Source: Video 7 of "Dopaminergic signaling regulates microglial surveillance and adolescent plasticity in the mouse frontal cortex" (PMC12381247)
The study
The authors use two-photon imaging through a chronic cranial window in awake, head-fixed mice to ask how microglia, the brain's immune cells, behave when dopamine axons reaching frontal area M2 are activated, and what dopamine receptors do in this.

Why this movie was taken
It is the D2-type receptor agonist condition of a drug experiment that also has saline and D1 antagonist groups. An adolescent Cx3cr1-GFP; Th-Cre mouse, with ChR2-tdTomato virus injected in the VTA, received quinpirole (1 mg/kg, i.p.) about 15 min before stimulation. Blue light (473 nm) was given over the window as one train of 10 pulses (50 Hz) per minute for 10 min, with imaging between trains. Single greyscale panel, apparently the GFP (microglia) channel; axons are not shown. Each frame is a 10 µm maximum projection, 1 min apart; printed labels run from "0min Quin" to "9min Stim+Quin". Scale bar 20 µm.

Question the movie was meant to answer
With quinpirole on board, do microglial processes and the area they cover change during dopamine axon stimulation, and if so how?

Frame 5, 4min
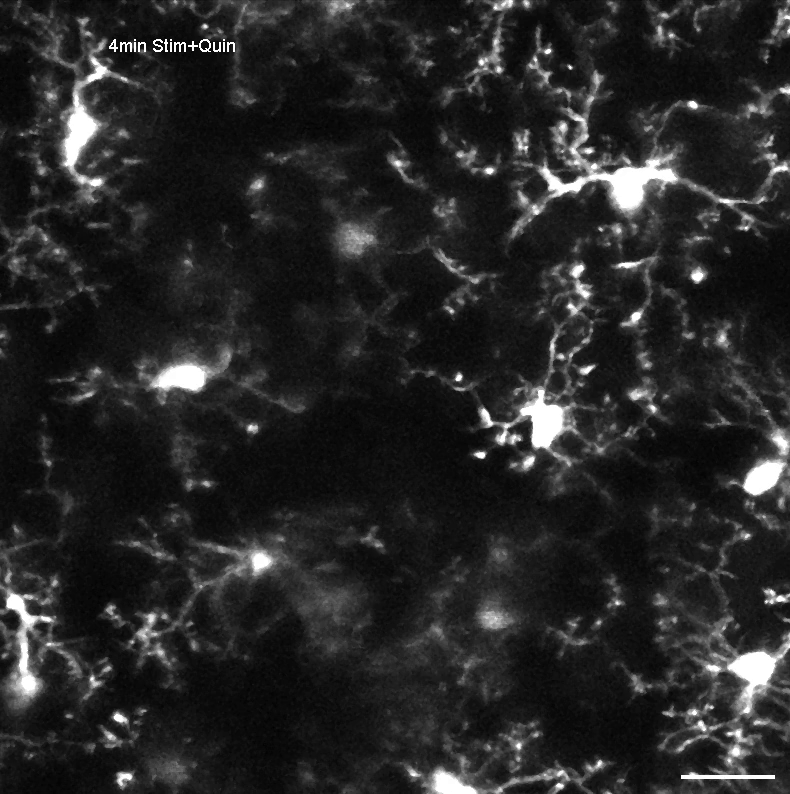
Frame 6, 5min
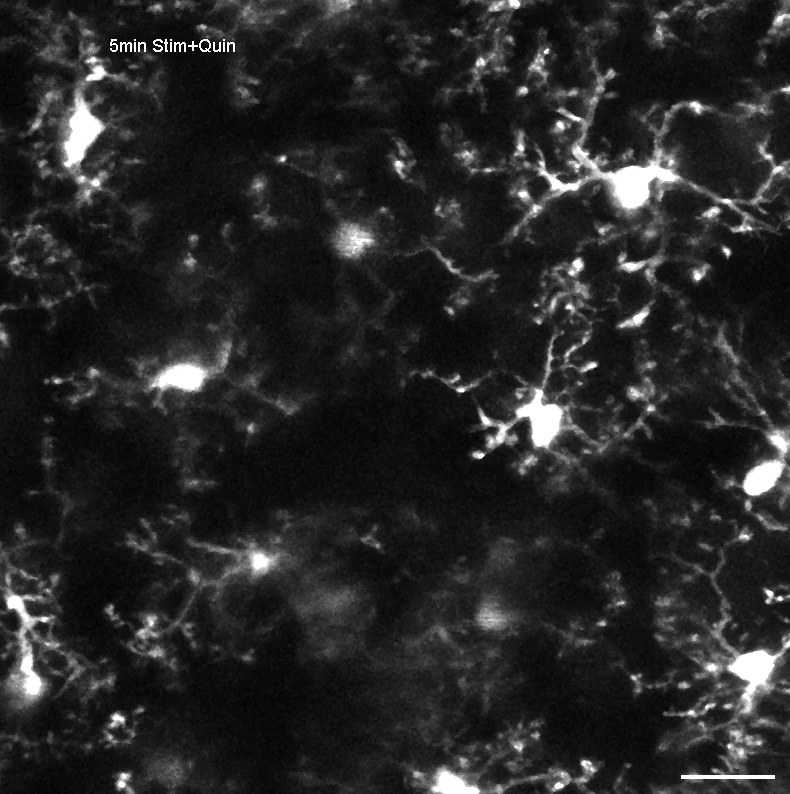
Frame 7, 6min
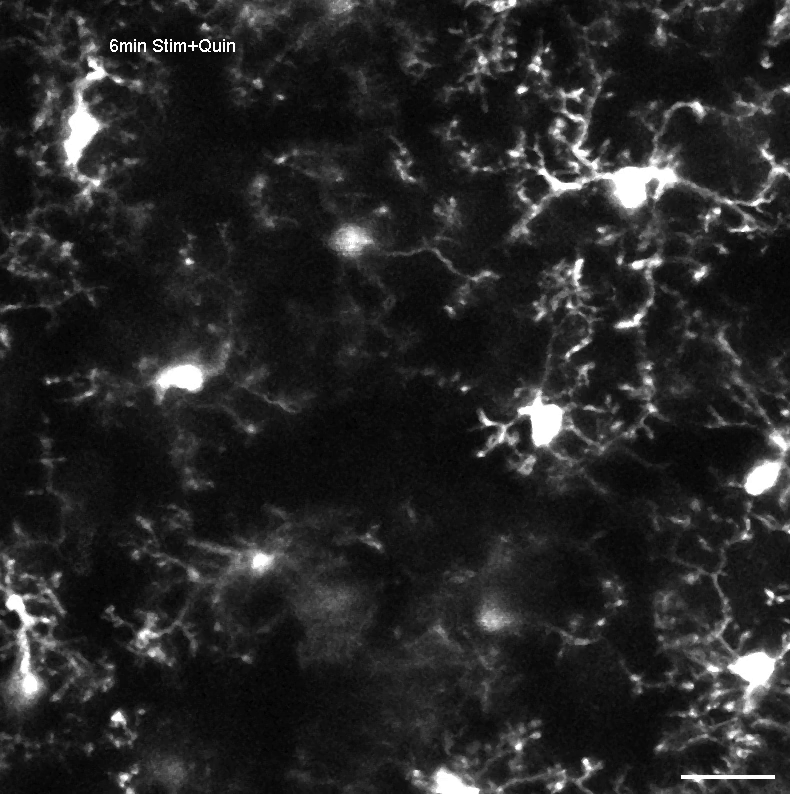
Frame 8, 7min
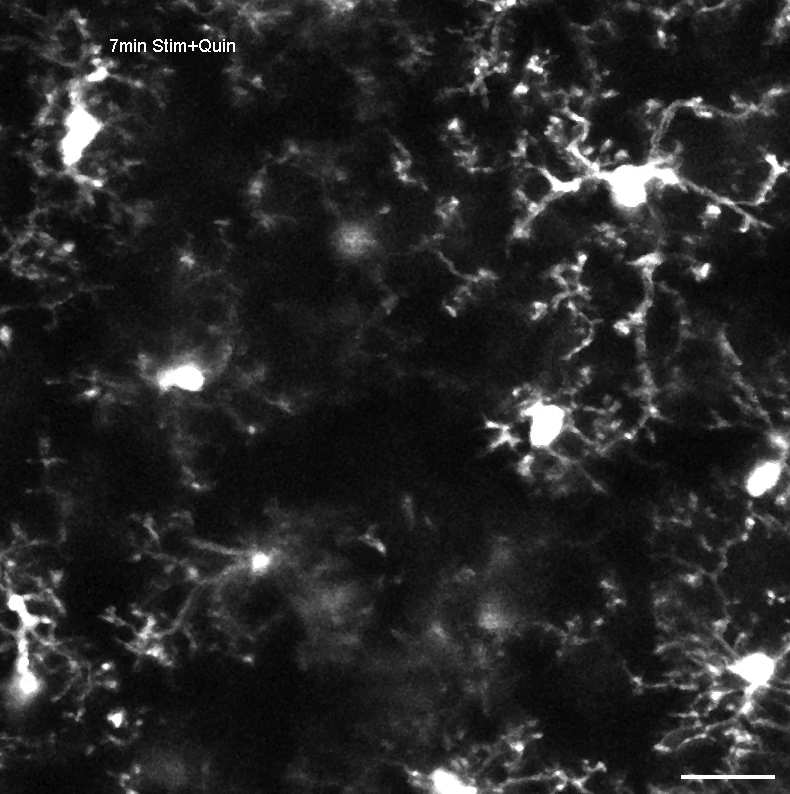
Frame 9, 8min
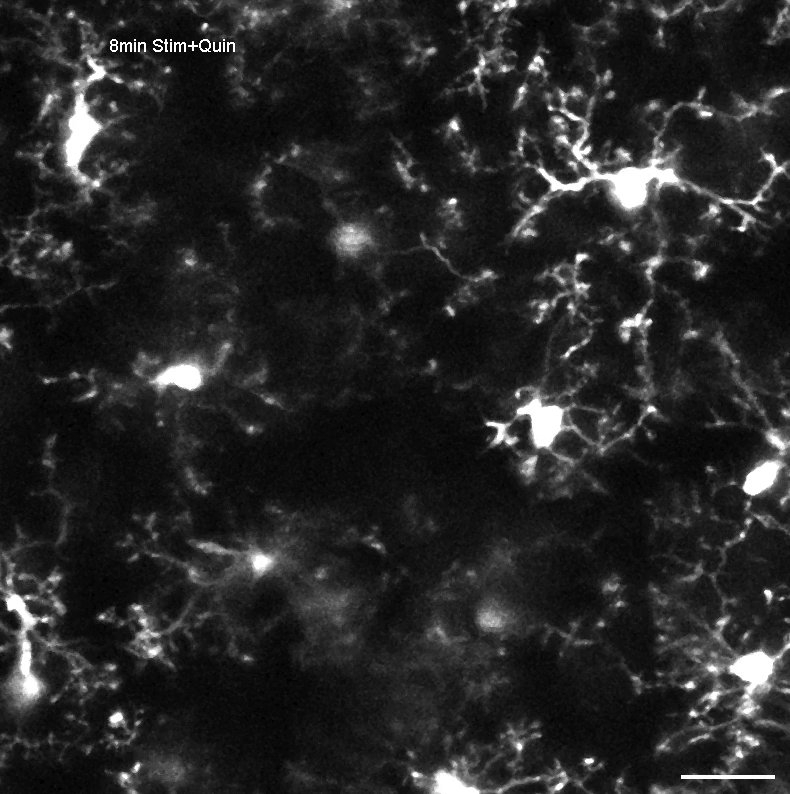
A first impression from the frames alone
One branch is lost by pinching near its base, then beading, while other branches of the same cell persist. Seen: the branch thins to a thread just beyond a swollen stump at 4 min while its distal part stays sharp. It is beaded at 6 min, absent by 7 min, and only a star-shaped stump remains to 9 min. Inference: this is not simple tip-first withdrawal, because the shaft appears to narrow near the soma before the distal part disappears. It could be local constriction, loss of cytoskeletal support with cytoplasm draining both ways, or shedding of a distal fragment. Branch-specific loss would mean the stimulus, if it matters, acts through a local cue or local signalling state rather than uniformly across the cell.

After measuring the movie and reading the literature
A microglial branch collapses as focus shifts
In one brain immune cell, one long branch thins near its base, beads and vanishes, but a second branch of that cell fades too and the focal depth shifts at key moments, so ordinary retraction exaggerated by focus drift is more likely than a new way of shedding a branch.

The test that would decide this, the unprojected image stack, is not available, and everything below rests on 1 branch of 1 cell in 1 movie, with 0 clear repeats in 5 others.

What is seen is close to the first reader's description. The long left branch is continuous to 2 min. At 3 min its shaft becomes a bright spindle; at 4 min the spindle lies nearer the base with a dim thread behind it while the far piece stays bright. Beads follow at 6 min and little remains at 7. The bright edge moves inward about 7.9 µm from 3 to 7 min, so the thin zone is a widening wake and not a fixed constriction. The tip edge retreated about 4 µm by 2 min, then held still until 5 min while the gap formed. That leaves the order mixed: some tip loss first, then shaft loss.

The branch-specific reading fails. The upward shaft of the same cell fades from 145 to 45 between 5 and 7 min, while its far plexus and the right arms stay.

Focus also shifts. Three blurred somas dim at 4, 7 and 9 min and partly recover at 8, and four other structures change in the opposite sense (r -0.80 between steps). Unselected tiles agree modestly (p 0.037), and structure loss across the field tracks the index (rho -0.77). These steps match the pinch and the vanishing. Yet focus does not explain everything: frame-to-frame changes in the branch barely follow it (0.25), the far piece brightens at the 4 min step, beading occurs without a step, the stump gap is not refilled at 8 min, and the loss is extreme for the field (94% against a median of 3.3%).

A gap detector gave 17 hits in 4 of the 5 other movies, including both unstimulated ones; 13 were viewed and none was a clean repeat. Nothing here shows or excludes an effect of quinpirole or light.

The paper reports population-level retraction and outlines retracted processes in Fig. 2d, without describing how a branch is lost. Light without ChR2 leaves surveillance and volume unchanged. Independent behaviour and disappearance of processes are known. I judge this ordinary retraction exaggerated by focus drift (about 60%), mostly focus artefact (22%), with true pinching or shedding unlikely (10%). Cause and mechanism are untested.

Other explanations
(a) Mostly focus or tilt artefact: about 22%. For: the focus shift is shown, with steps at the pinch (4 min) and the vanishing (7 min); the upward shaft fades in place with its far plexus kept. Against: in-plane inward motion from 3 min, beading at 5-6 min without a focus step, weak step correlation (0.25).

(b) True local constriction or shedding of a distal fragment: about 10%. For: thin gap with bright far piece at 4-5 min, then beads; tip edge static at 172-174 px while the gap forms. Against: the gap's inner edge moves inward; no stable or engulfed fragment is followed; the far piece may join a second process. Spots reappear near the path at 8-9 min (outermost above 70 at 153 and 131 px) and could be remnants or new tips; not resolved.

(c) Two processes overlapping in projection: about 8%. For: thin continuation to the right at 2-5 min. Against: continuous shaft at 0-2 min.

(d) Effect of quinpirole or light: not testable from 1 event. Detector hits per 10,000 px of traced process: 4.3 here (7 hits), saline 2.9 (7), SCH 0 (0), unstimulated 8.5 (4), stimulated 3.2 (2), adult unstimulated 2.0 (4). Hits are mostly tangles or motion, so these rates neither show nor exclude an effect.

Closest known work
Nearest opened: PMC12772526 (passages): states microglial processes act independently with no overall synchrony, citing Davalos and Nimmerjahn 2005. Same: branches of one cell behave differently. Left as new: only the shaft-first order and beading, in 1 branch, unproven.
PMC6513965 (passages): awake and anaesthetised mice followed over 30 min; primary processes disappear without this drug. Base-first order not described in passages read.
PMC5783715 (passages): continual extension and retraction; retraction on THIK-1 block.
PMC9674339 (passages): zebrafish thick branches retract at about 3.6 µm/min; here the stump edge moves about 2 µm/min on average (4.5 at first). Different species.
PMC12381247 (source, opened): population-level retraction during dopamine-axon stimulation.
Searches for beading, fragmentation or shedding gave no direct match; limited to titles and abstracts in open PubMed Central.

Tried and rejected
Lateral drift: rejected (0.4 px). Bleaching: cannot be judged, frames are intensity-matched. Focus as full explanation: not upheld (step correlation with distal branch 0.25, p 0.52). My earlier claim of steady tip-first fading: narrowed after measuring the edge. First focus boxes were misplaced and redone. Gap detector: finds the target event but is noisy; 13 of 17 control hits viewed, no rate comparison claimed. Video 1 has strong frame-to-frame change (adjacent-frame correlation down to 0.27).

